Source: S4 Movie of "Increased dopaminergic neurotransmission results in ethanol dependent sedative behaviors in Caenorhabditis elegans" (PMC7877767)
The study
The authors place adult worms on food-free agar plates spread with 400 mM ethanol, film them crawling, and score the number and amplitude of body bends separately for the anterior and posterior halves. They compare wild type with dopamine-pathway mutants, including animals lacking the dopamine autoreceptor DOP-2, and with animals in which single neurons have been destroyed.

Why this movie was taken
It is one of a set comparing mock-ablated and PDE-ablated animals, wild type and dop-2 mutant. PDE is a pair of dopaminergic sensory neurons in the posterior half of the body. Here the worm is wild type; PDE was killed with a two-photon laser at the L2 larval stage and the animal grew to young adult before the assay. One panel, transmitted light, no fluorescent marker visible. Filmed at 120 min of ethanol exposure; the methods give 10 frames per second for 1 min. No clock or scale bar is printed in the frames shown.

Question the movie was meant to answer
How does a wild-type worm lacking PDE move after 120 min on ethanol?

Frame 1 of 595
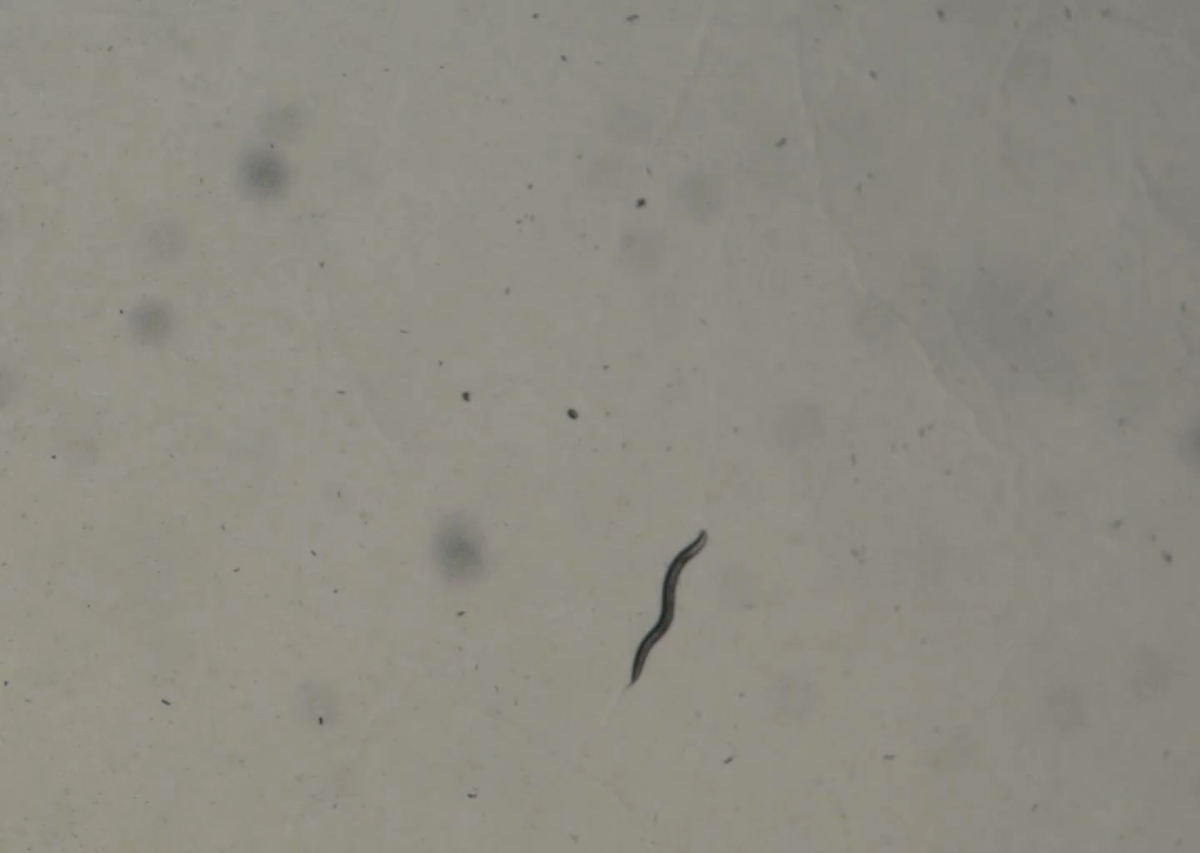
This young adult worm holds alternating shallow bends along its whole body, so its motor system is still patterning opposed dorsal and ventral contraction, although one still frame cannot show whether it is crawling. The blunter, paler end is probably the head and the finely tapered end the tail.

In *C. elegans*, cholinergic motor neurons excite body-wall muscle on one side while GABAergic neurons relax the opposite side. Stretch feedback passes each bend along the body, and in forward crawling the wave runs from head to tail and pushes against the agar. Dopamine tunes this circuit. It comes from CEP and ADE neurons in the head and from the PDE pair in the posterior body, whose ciliated endings sense mechanical contact, and DOP-2 autoreceptors are thought to restrain its release.

Ethanol depresses locomotion in worms, partly by opening the BK potassium channel SLO-1. This wild-type animal has had 120 min of exposure and lost PDE at L2, so the test is whether its posterior half still bends in step with its anterior half without that local dopamine source. Both halves are curved here, with no coil or limp, straight tail, which argues against complete posterior flaccidity but says nothing yet about bend rate or propagation.

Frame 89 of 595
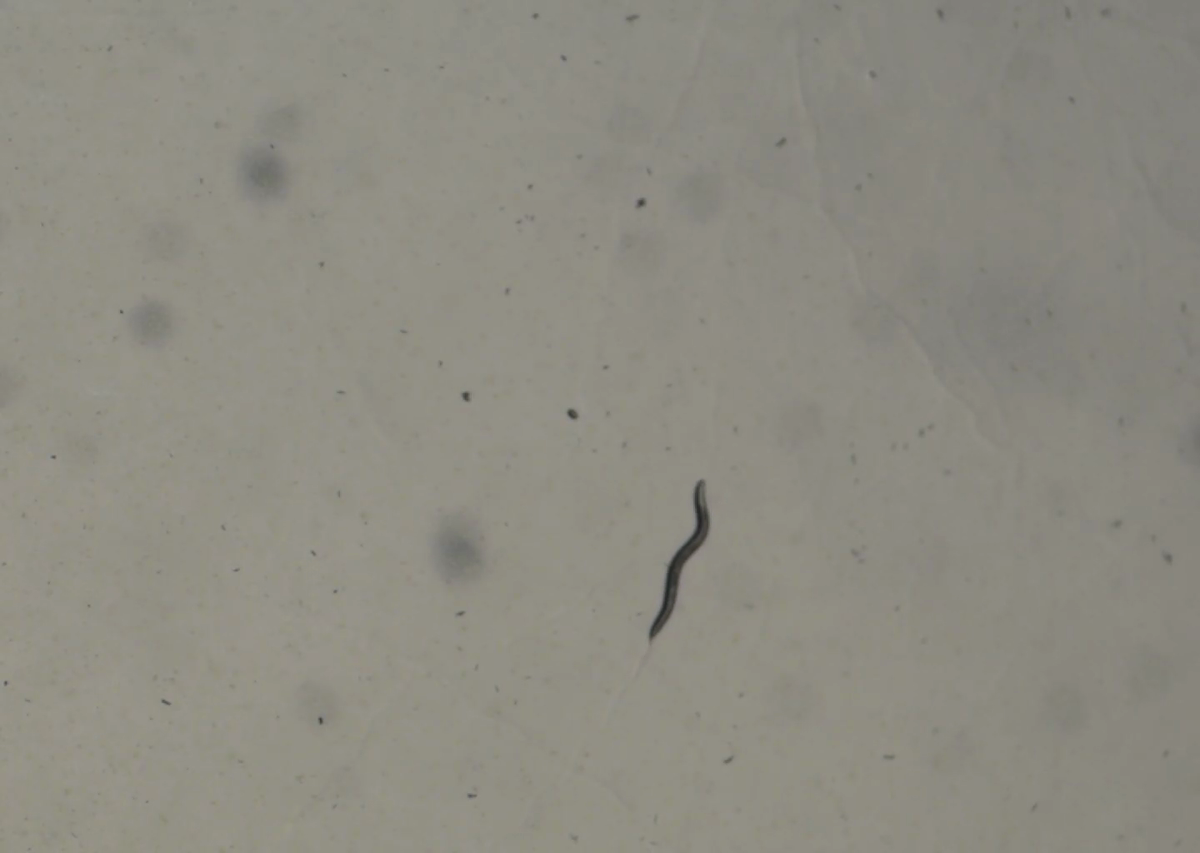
The worm is crawling forward: its blunt end leads and the tapered tail follows almost the same path, which supports the earlier head-tail assignment. Each camera image is repeated three times in the file, so if images were taken at the stated 10 per second this stretch lasts about 3 s, not 9. On that scale the head hooks to one side, crosses over and hooks back in about 2.1 s, close to the main rhythm of about 0.47 Hz in untreated wild type crawling off food [PMC7986531]. The head rhythm therefore looks little slowed. Progress is more modest: 0.28 body length, about 0.09 per second. Untreated adults averaged about 0.19 mm per second in one assay [PMC6629859], though without a scale bar the comparison is loose.

The head bend formed early moves back to midbody within about 2 s, while the posterior half keeps shifting through shallow bends. Wave propagation therefore seems to survive without PDE, probably through stretch feedback between motor neurons. Each cycle gains only about 0.2 body length, and the travelling bends slide backward over the agar as far as the body advances or further, so the shallow bends probably grip weakly. Ethanol acting on the motor circuit could explain this; this animal alone cannot separate that from PDE loss.

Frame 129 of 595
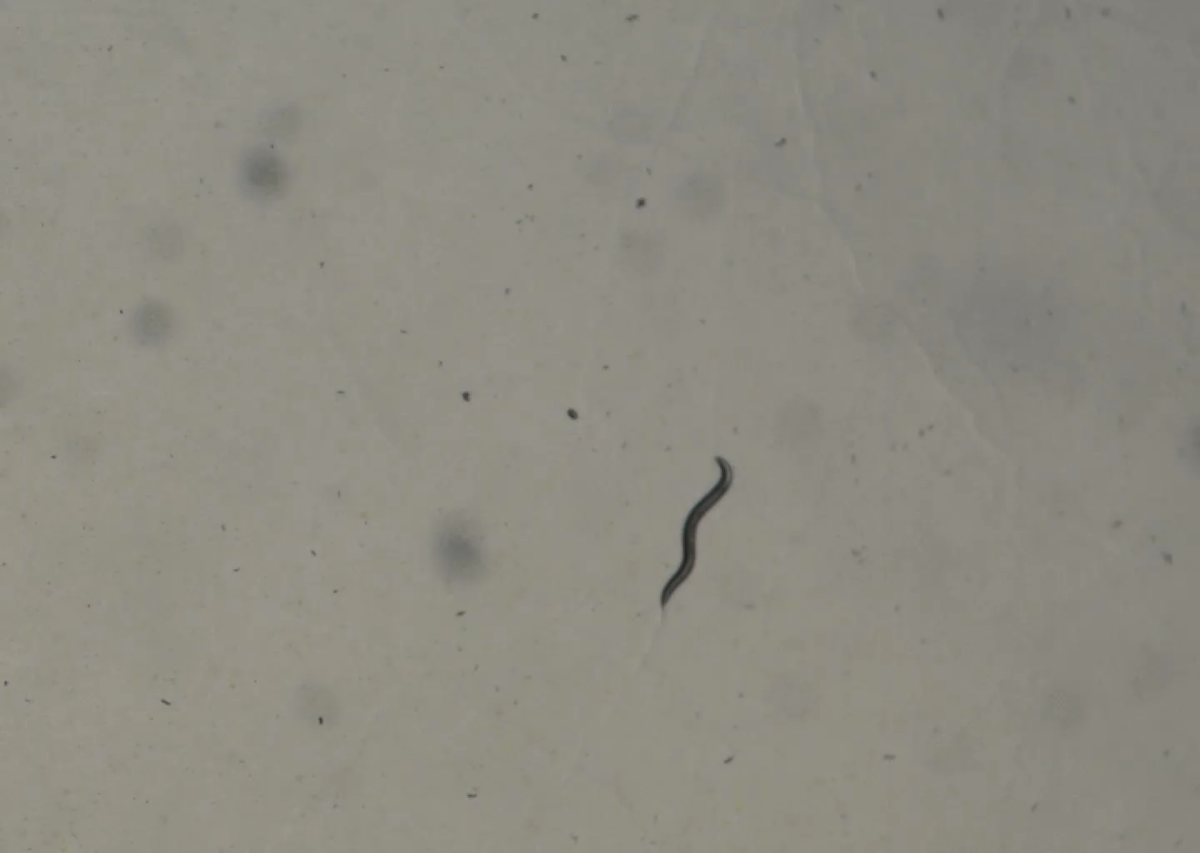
The worm keeps crawling forward and speeds up, gaining 0.2 body length in 1.3 s, about 0.15 per second. Its head circuit cycles faster too: the hook that ends this stretch comes about 1.7 s after the previous one, against 2.1 s before. The head bends deeply to one side by about 0.3–0.6 s, then crosses over by 0.8 s and ends in a sharp hook, so the head and neck motor circuit alternates strongly.

The neck bend made in that first swing travels toward midbody, and the posterior half reverses its curvature with no sign of dragging passively. This strengthens the case that wave propagation survives without PDE, although the posterior bends stay shallower than those of the head.

The bends are deeper than in the previous stretch, yet they still drift backward over the agar, by about as far as the body advances. A quicker rhythm and deeper bends therefore probably both contribute to the extra speed, while slip still wastes much of the wave. Weaker contraction of posterior muscle under ethanol could flatten the posterior bends, but bends also normally shrink toward the tail, so this is not evidence for a PDE-specific defect.

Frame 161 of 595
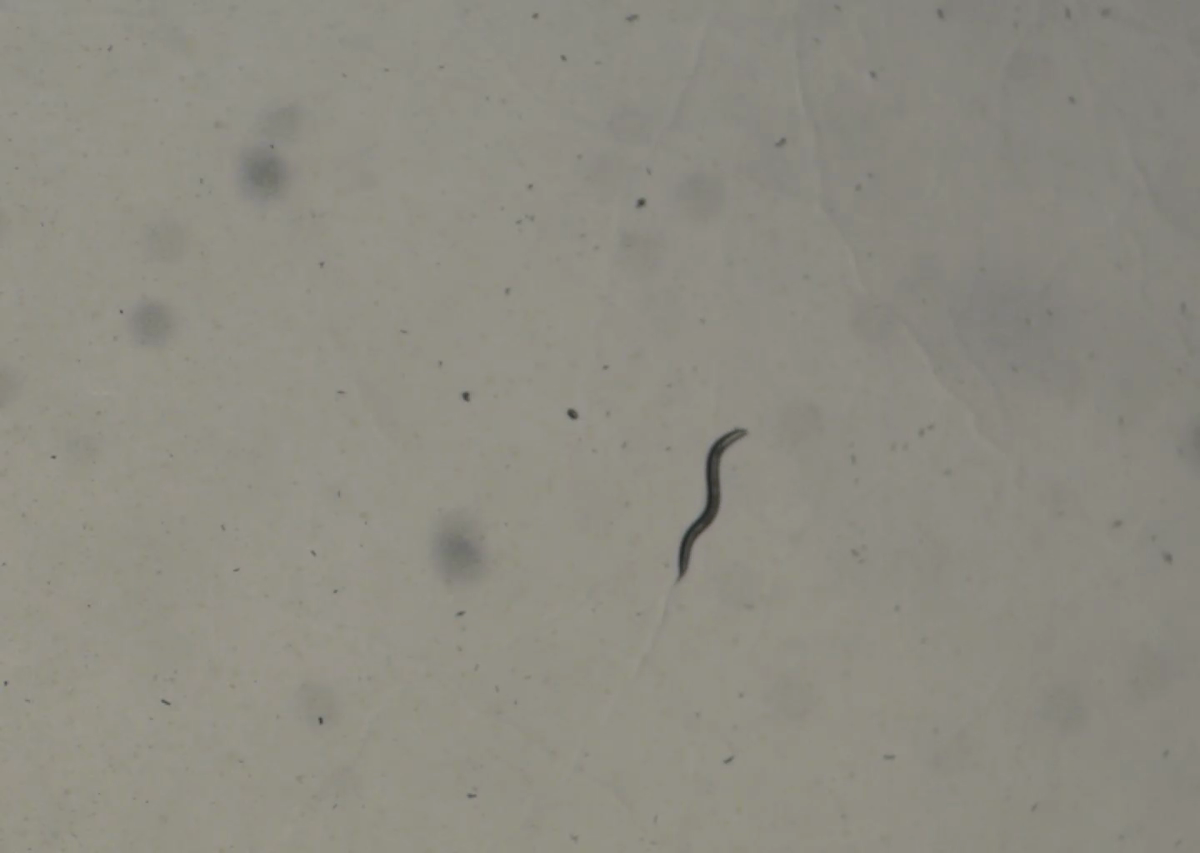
The worm keeps crawling forward at about 0.16 body length per second, holding the faster pace, and completes about half a head cycle in 1.1 s. The hooked head opens over about 0.3 s, then bends to the opposite side and holds that bend as it deepens. Neck muscles on one side probably relax as the others contract.

The bend behind the hook moves into the midbody, while the midbody bend before it reaches the posterior and replaces the curvature near the tail. The wave thus runs into the tail region without PDE, probably through motor-neuron and stretch coupling that needs no local PDE dopamine.

The worm gains about 0.17 body length. Its grip now differs along the body: the bend entering midbody slides backward over the agar about as far as the body advances, the one entering the posterior only half as far, and the new, deep head bend stays almost fixed. Slip is therefore not a uniform property of this animal, and deeper bends probably hold better. Without a mock-ablated comparison, the shallowness of the posterior bends cannot be assigned to ethanol or PDE loss.

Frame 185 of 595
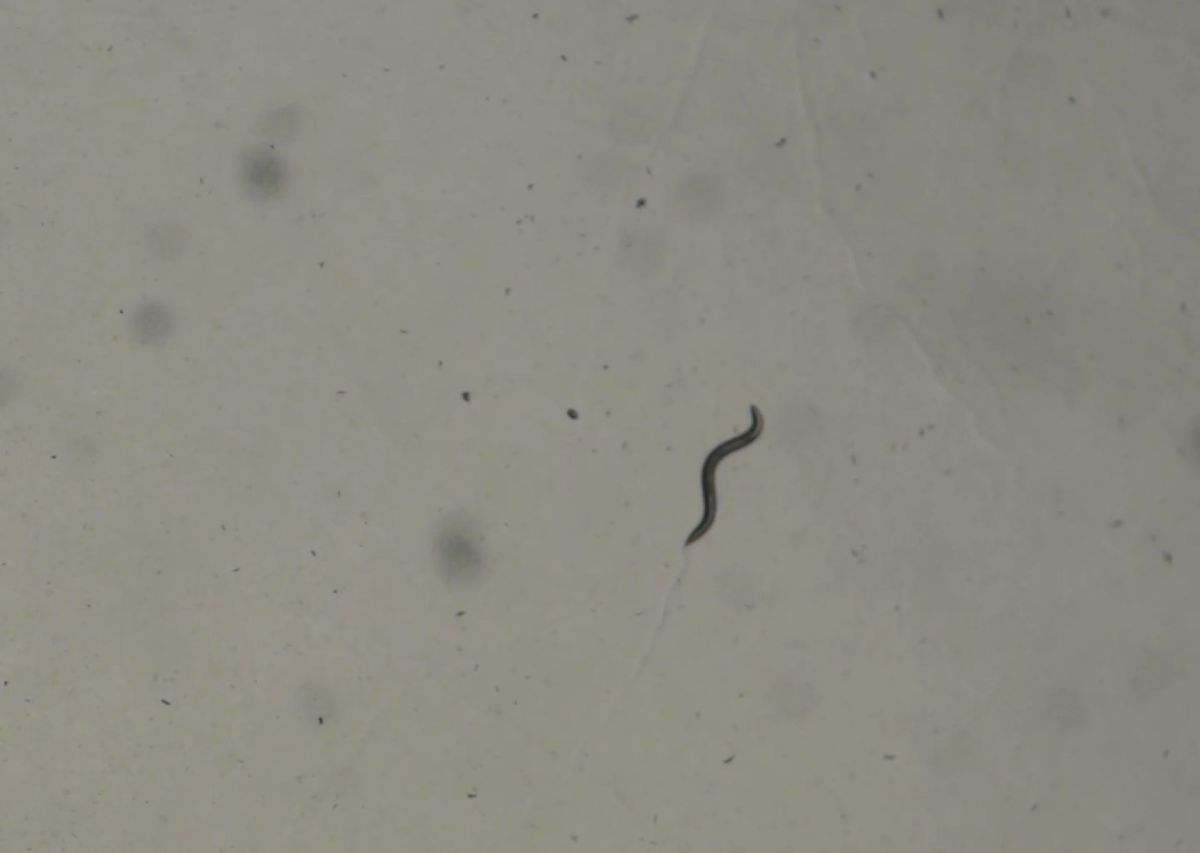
The worm continues forward and makes its fastest progress so far while its head bend reverses again. The head deepens its existing bend for about 0.3 s, then the tip swings to the other side and forms a hook by 0.7–0.8 s. That returns it to about the hooked posture of 1.9 s earlier, so the rhythm stays near 0.5 Hz. Head motor neurons are probably switching drive from one set of neck muscles to the opposing set.

The neck bend meanwhile stays deep and moves back toward midbody, and the midbody bend advances into the posterior. The last bend near the tail disappears as the tail swings into the new curve, so the posterior half still follows the wave without PDE.

The worm gains nearly 0.2 body length in 0.8 s, more than 0.2 per second. The bends now stay almost fixed on the agar while the body slides through them, and they are deeper than in the earlier stretches. Deeper bends are probably pushing better against the agar. This suggests propulsion varies from cycle to cycle, rather than declining steadily under ethanol.

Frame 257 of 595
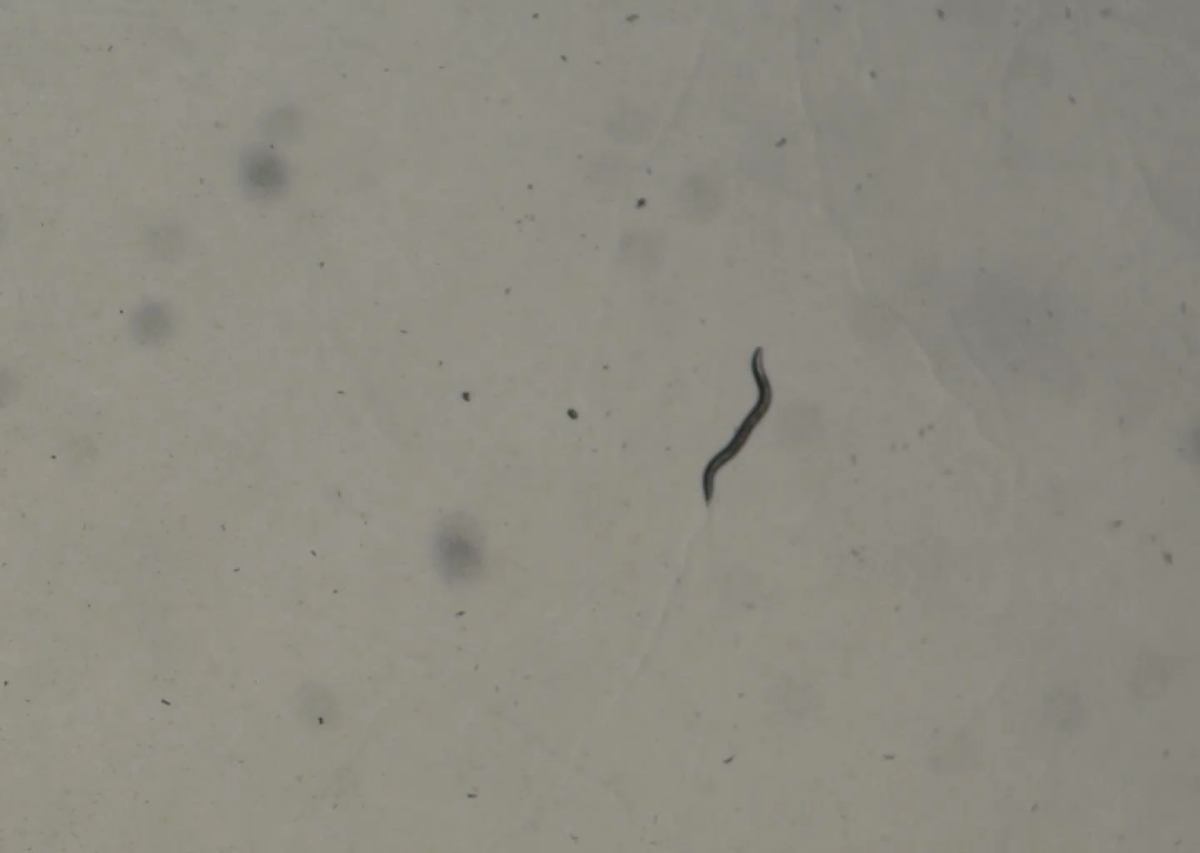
The worm keeps crawling forward, but the earlier speed does not last: it gains about 0.17 body length in the first 1.2 s and only 0.11 in the next 1.2 s. The head circuit keeps its rhythm, with hooks 1.7 s apart, but the swing between them is short. The hook opens, the head bends to the other side for about 0.7 s, and a second hook to the original side forms by 1.7 s. That opposite bend is nearly as deep as usual at the head but fades in the neck.

The earlier neck bend reaches midbody by about 1.2 s and then fades, leaving that region nearly straight. Probably the short opposite swing gave the motor neurons behind it little curvature to relay, although ethanol could also be weakening transmission or contraction.

The posterior half still takes part without PDE: its deep bend passes toward the tail while staying almost fixed on the agar as the body slides through it. The anterior bends slide back by about half as far as the body advances or more. The posterior thus keeps its grip even as the worm slows, so weak anterior and midbody bends, which supply little push, are the likelier cause of the lost speed.

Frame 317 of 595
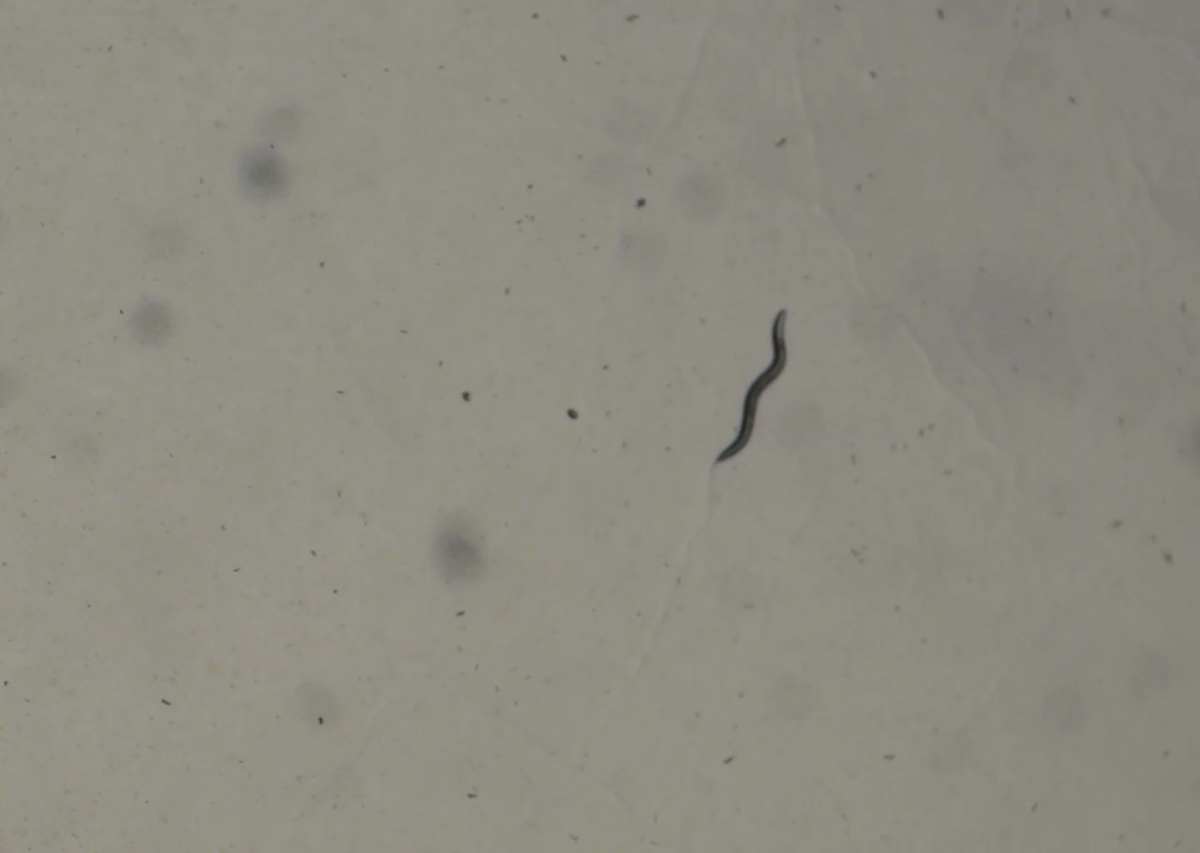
The worm makes one fuller cycle of forward crawling in 2 s, and this time its head bends to both sides strongly. The head crosses over by about 0.5 s, holds that bend for about 0.3 s, hooks back to the original side by 1.4 s and is straightening again at the end, so opposing neck muscles probably each get a strong phase of drive.

The midbody, nearly straight at the start, regains clear curvature. The bend in the neck travels through it into the posterior half and deepens there, the new opposite bend follows, and the old bend near the tail runs off the end. This fits the earlier idea that a weak swing left little curvature to relay, and argues against persistent midbody flaccidity. Posterior relay again works without PDE.

Yet the worm gains only about 0.23 body length, 0.115 per second, about the pace of the preceding second. Neck bends slide backward over the agar by about half as far as the body advances, and the bend entering the posterior by nearly as far, while the bend leaving the tail holds. Restoring the wave thus did not restore the earlier speed, and slip of the shallower neck and midbody bends looks more limiting than uneven head swings.

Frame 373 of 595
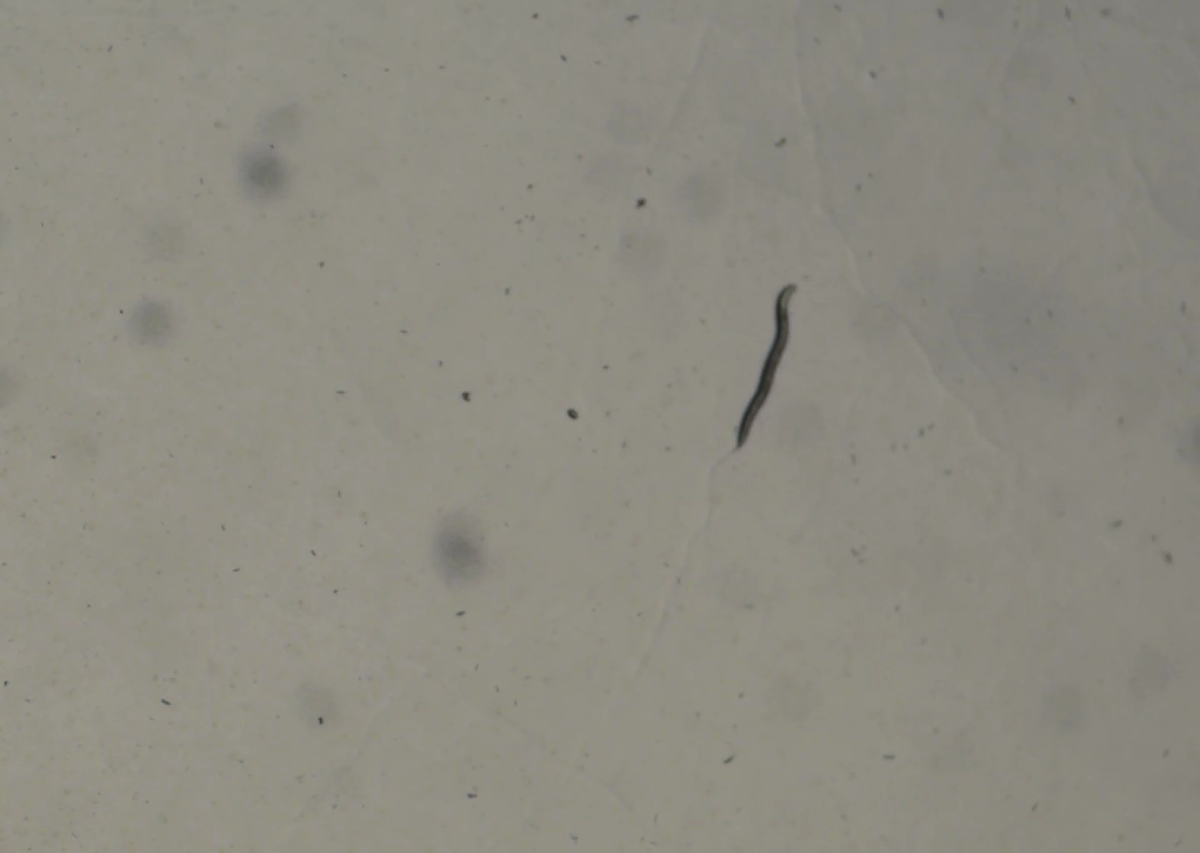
The worm keeps crawling forward, but its body wave now fades before reaching the posterior, and its progress drops to 0.15 body length in 1.9 s, 0.08 per second against 0.115 in the previous cycle. The head circuit still alternates: the head bends away from the last hook's side by about 0.2 s, hooks back to that side by 1.1 s, and has crossed over again by the end, a cycle of about 1.9 s.

Both swings are weaker than in earlier cycles, and the bend from the first one is nearly gone before midbody. The deeper bend made by the previous hook also loses depth in midbody, while the older posterior bends shrink or run off the tail. The posterior half ends almost straight. Weak head swings, proposed earlier as a cause of flattening, therefore precede this lapse too, but loss of amplitude in transit adds to it. Weaker motor-neuron coupling or muscle contraction under ethanol could cause either.

All the shallow bends now slide backward over the agar at least as far as the body advances, which fits the slower pace. The midbody recovered after flattening before, so this may be another passing lapse. Loss of PDE dopamine could contribute, but this animal alone cannot show that.

